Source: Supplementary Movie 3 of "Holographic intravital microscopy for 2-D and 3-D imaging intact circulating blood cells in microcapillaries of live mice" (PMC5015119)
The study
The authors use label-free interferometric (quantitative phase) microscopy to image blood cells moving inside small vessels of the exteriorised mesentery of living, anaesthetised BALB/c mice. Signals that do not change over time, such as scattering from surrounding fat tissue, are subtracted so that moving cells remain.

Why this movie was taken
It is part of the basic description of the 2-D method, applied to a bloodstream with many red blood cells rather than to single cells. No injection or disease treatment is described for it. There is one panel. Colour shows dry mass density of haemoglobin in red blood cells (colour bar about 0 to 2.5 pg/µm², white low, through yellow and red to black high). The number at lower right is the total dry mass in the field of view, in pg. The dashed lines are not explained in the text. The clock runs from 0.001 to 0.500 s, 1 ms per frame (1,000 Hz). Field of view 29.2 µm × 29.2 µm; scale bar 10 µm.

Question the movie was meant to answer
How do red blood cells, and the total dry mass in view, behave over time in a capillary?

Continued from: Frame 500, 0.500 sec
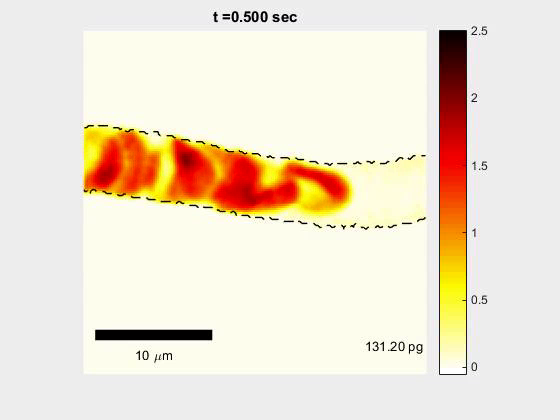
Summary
Pressure-driven plasma carries haemoglobin-filled red cells through this mesenteric capillary, about 5.3 µm wide between the dashed lines. The cells bend and overlap to fit, and travel as trains separated by plasma. From 0.001 to 0.080 s they move at about 0.2 mm/s, while a packed group about 17 µm long enters, lagging slightly so that a plasma gap opens ahead of it. More cells follow, and total dry mass peaks near 203 pg at 0.141 s.

Flow quickens smoothly from about 0.075 s to about 0.34 mm/s near 0.2 s, as that group drains and a lone disc passes nearly face-on. A train at least 40 µm long, including a dense U-shaped cell, then fills the vessel and holds the load near 169 to 173 pg from about 0.261 to 0.292 s. Its departure, followed by a plasma gap of about 8 to 9 µm, takes the load to about 90 pg at 0.401 s. Flow eases to about 0.2 mm/s, and a staggered group brings the load back to 131.20 pg at 0.500 s.

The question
The movie answers this clearly for bulk behaviour and partly for single cells. Red cells pass in one direction without stopping, singly or in overlapping trains, holding bent shapes with modest changes. Total dry mass fluctuates with the number and packing of cells in view: it rises as the packed group and its followers enter (0.020 to 0.141 s), falls as that group leaves and sparser cells pass (to 0.231 s), and drops lowest when plasma fills much of the segment (0.401 s). I saw no sign of cells gaining or losing haemoglobin; the lone disc kept about 17 to 18 pg as it crossed, close to the 16.4 pg of healthy mouse red cells [PMC4650620]. Overlap prevents reliable cell counts and most single-cell masses, and projection leaves folds, tilts and cups hard to distinguish. Several cup-like ends hold nearly two cells' mass, so they are probably nested cells.

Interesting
1. Haemoglobin load varied more than twofold within 0.26 s. Uneven splitting of cells at upstream branches, known from other networks [PMC5114676], or slow cells gathering followers, could make oxygen delivery patchy. The variation is certain, the cause a guess. Imaging upstream branches with oxygen-sensitive phosphorescence would test it.

2. Speed did not simply follow local load: it kept rising after the 0.141 s peak, yet was slower near the 0.401 s minimum, with almost no correlation overall (about 0.16). Resistance or pressure elsewhere probably sets flow. I am moderately confident, given one vessel and half a second. Longer recordings with ECG, breathing and neighbouring vessels would test this.

3. Deformed cells held their orientation: the U-shaped cell travelled about 20 µm (0.229 to 0.292 s) opening toward the same wall. Neighbours and wall shear may prevent tumbling, while the membrane could still circulate unseen. I am confident of the stable orientation, less so of the three-dimensional shape. Tomographic imaging and membrane-bound beads would test both.

4. The packed group's roughly 143 pg would fill about 420 fL at normal red-cell haemoglobin concentration, slightly more than a round tube of its width and length holds (about 385 to 400 fL). The vessel may therefore be deeper than it is wide, letting cells overlap along the line of sight. Confidence is low, because calibration error could explain it; a cross-section would tell.

